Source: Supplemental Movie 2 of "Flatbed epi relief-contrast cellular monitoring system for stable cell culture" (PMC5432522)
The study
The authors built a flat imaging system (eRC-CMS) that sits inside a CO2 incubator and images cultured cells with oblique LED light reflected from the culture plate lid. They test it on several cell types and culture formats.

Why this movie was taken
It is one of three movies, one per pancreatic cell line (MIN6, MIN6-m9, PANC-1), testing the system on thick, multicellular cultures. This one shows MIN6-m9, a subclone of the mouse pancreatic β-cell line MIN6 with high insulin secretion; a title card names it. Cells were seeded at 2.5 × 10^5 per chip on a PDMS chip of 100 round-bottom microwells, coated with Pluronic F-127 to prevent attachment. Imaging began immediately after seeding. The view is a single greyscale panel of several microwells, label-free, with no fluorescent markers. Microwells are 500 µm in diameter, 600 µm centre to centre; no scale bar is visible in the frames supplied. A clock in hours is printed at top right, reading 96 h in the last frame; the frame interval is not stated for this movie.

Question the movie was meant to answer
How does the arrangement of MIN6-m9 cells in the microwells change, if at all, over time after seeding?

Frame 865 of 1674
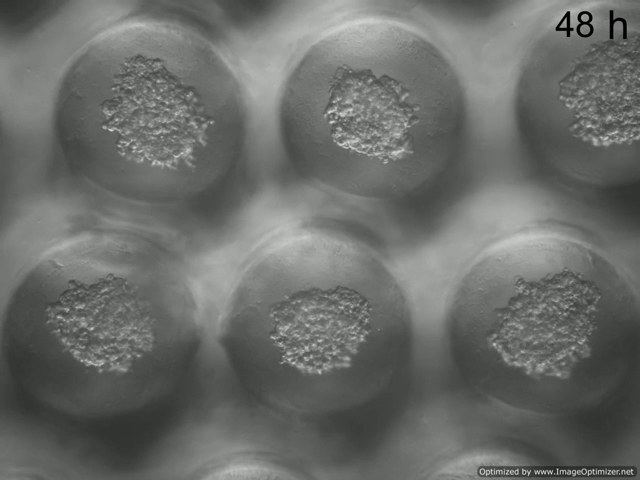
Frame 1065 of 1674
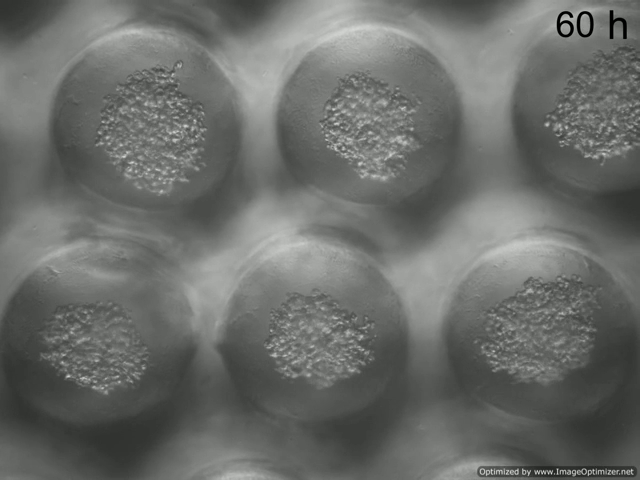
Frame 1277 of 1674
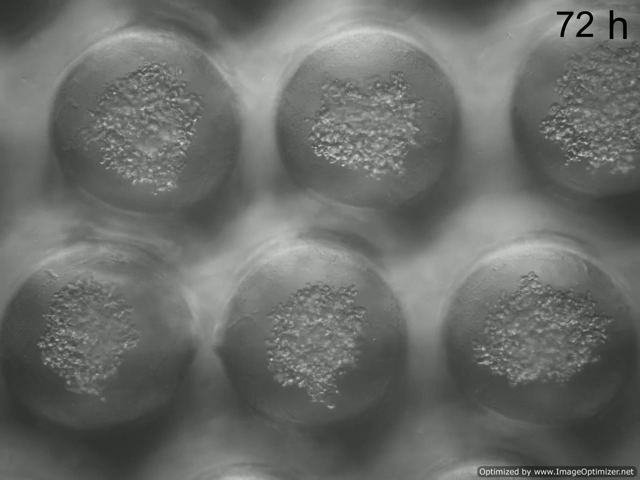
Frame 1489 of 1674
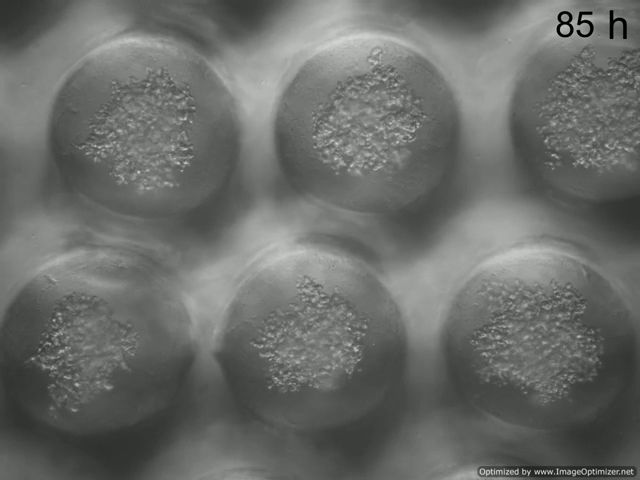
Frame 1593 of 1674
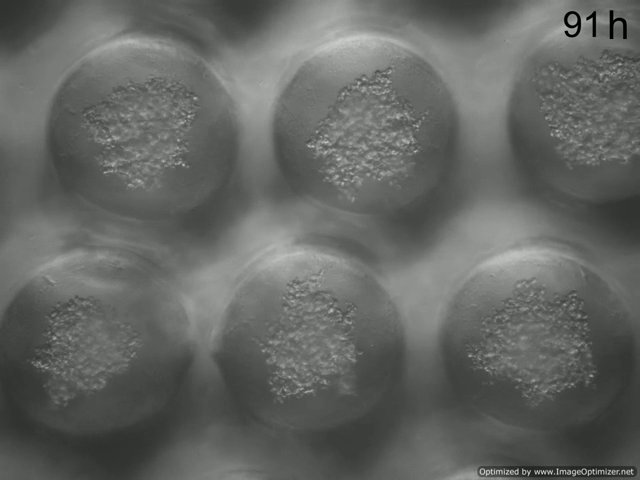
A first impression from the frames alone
Whole aggregates repeatedly tip or roll, with onset well after assembly. Seen, as recorded in the notes: from about 48 h much of the visible surface is replaced between successive images about 11 min apart while the well wall stays sharp, often at 60-85 h and less in the last hours. Neighbours do not jump together more than chance. Inference: linked cells rock as a body on a low-adhesion curved floor. A changing centre of mass from division, shedding or lobe growth could make a knobbly body repeatedly topple to a new resting position, so no active rotation motor is needed. Active cortical contraction or local convection remain alternatives.

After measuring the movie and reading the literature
Loose beta-cell clumps tip early, loosen late
In one recording of five clumps of an insulin-secreting mouse cell line, four showed occasional sudden shifts before 48 hours, some clearly whole-body tips, and after about 50 hours all five moved more and changed their surface faster, which fits, but does not prove, the loosening the authors already reported.

What causes the late change is untested: these files have no labelled nuclei, no fixed or inert control and no second MIN6-m9 movie. What can be seen is as follows, in five wells of one chip.

The first reader proposed that whole aggregates repeatedly tip or roll from about 48 h. Tipping is real, but it starts earlier. In the lower middle well a stable clump turns over about half an hour at 24-25 h, and in the upper middle well at 28-29 h; outline and surface grains move together. Nine sudden changes occur between 9.6 and 47.8 h in 4 of 5 wells; those two were checked by eye.

After about 50 h, frame-to-frame likeness of the surface falls in 5 of 5 wells, from 0.85-0.89 to about 0.3 at 60-84 h, and partly recovers, while the well walls stay matched at 0.98 or better. Turning per 10.6 min rises in 5 of 5 wells, 1.7- to 8-fold. It mostly reverses, yet net turn is clockwise in all five wells at 48-85 h, and two wells show short persistence. A weak shared drive or a measurement bias is therefore possible.

The surface also matches less well than shared motion predicts: at equal raw likeness, best local match is 0.60 late against 0.79 early, pooled over wells. I infer that cell-to-cell hold weakens and surface cells shift individually. Outlines roughen and three of five clumps widen by about 17%. Against this, a whole-body flow still fits most late displacement, match quality co-varies between wells both early and late, and real early tips reach values (0.53-0.79) that overlap the late ones and lie below my synthetic rigid rolls. I put loosening plus jostling at 0.65.

Toppling after slow shape change was not supported in the nine early events, with little power. Neighbours do not turn together at 60-85 h, though weak co-variation appears at 85-96 h. PANC-1 becomes steadier with time and compact MIN6 stays steady; as separate recordings these do not exclude a cause specific to this run.

The source paper already states that MIN6-m9 aggregates dissociated. Its Fig. 6 stops at 24 h; Supplemental Fig. 3 was read only as text. Organoid rotation is documented (PMC7903752). What is left as new is a descriptive time course of body motion in five wells, of modest interest.

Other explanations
A. Late toppling of a still cohesive body: for, early tips are real, affine motion fits most late flow, outline overlap falls; against, late steps are not rare and large, and residual before nine early tips was not raised (0.89, null 1.02±0.14; rotation 1.11, null 1.36±0.45). 0.15.
B. Persistent active rotation: for, the net turn is clockwise in 5 of 5 wells at 48-85 h and two wells show short persistence; one sequence (upper middle, 60-62 h) looks like a steady clockwise turn; against, net is only about 10-28% of path. 0.05 as main cause.
C. Convection, vibration or handling: for, the shared clockwise bias, and at 85-96 h weak cross-well correlation of speed (0.30, null -0.05±0.19) and |rotation| (0.22, null -0.01±0.20); against, at 60-85 h |rotation| 0.06 (null -0.03±0.11) and signed rotation -0.06 (null 0.01±0.12), and no late rise in two separately recorded movies. Correlations would miss a steady drive. 0.10 as main cause; a contribution is not excluded.
D. Imaging artefact: jitter removed, wall stays matched, but shared match-quality fluctuations are technical in part. A measurement bias could also produce the clockwise sign. 0.05 as main cause.
E. Thermal motion: Stokes-Einstein estimate (inference) about 0.7° rms per step; late rms 2.7-4.1° includes fit error. Insufficient alone.

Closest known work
Nearest is the source paper PMC5432522 (opened): same movie, reports late dissociation, not body motion. PMC7903752 (opened): rotation of pancreas and cholangiocarcinoma organoids; uniform monolayer rotation in matrix, whereas here aggregates are loose, matrix-free and mostly reverse. PMC10107647 (abstract only): tissues not attached to substrates are often 3D rotated during imaging. PMC10419262 (opened): spheroids drift and fuse in concave agarose wells; no tipping in the passages read. PMC6361217 (opened): phases of spheroid formation, loose clusters on actin disruption; no body motion in the passages read. PMC7787963 (opened): motility and N-cadherin in fibroblast aggregation. Left as new: only the time course of body motion and surface matching in five MIN6-m9 wells.

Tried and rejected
Withdrawn on checking: that diameter barely changes (3 of 5 wells widen about 17%), and that late turning has no directional memory (5 of 5 net clockwise at 48-85 h, superlinear growth in 2 of 5). Also dropped: that the late phase is purely cell churning (affine motion still fits most displacement). A slow shape change before early tips was sought and not found. Two displacement runs timed out and gave nothing usable, replaced in a check. Flow without registration was contaminated by about 1 px jitter; rotation in a check is from the unregistered field, where a pure shift does not alter it. MIN6 registered data are sampled every fourth kept frame. Searches found no direct match. No new test was run for this revision because all 40 calls are used.

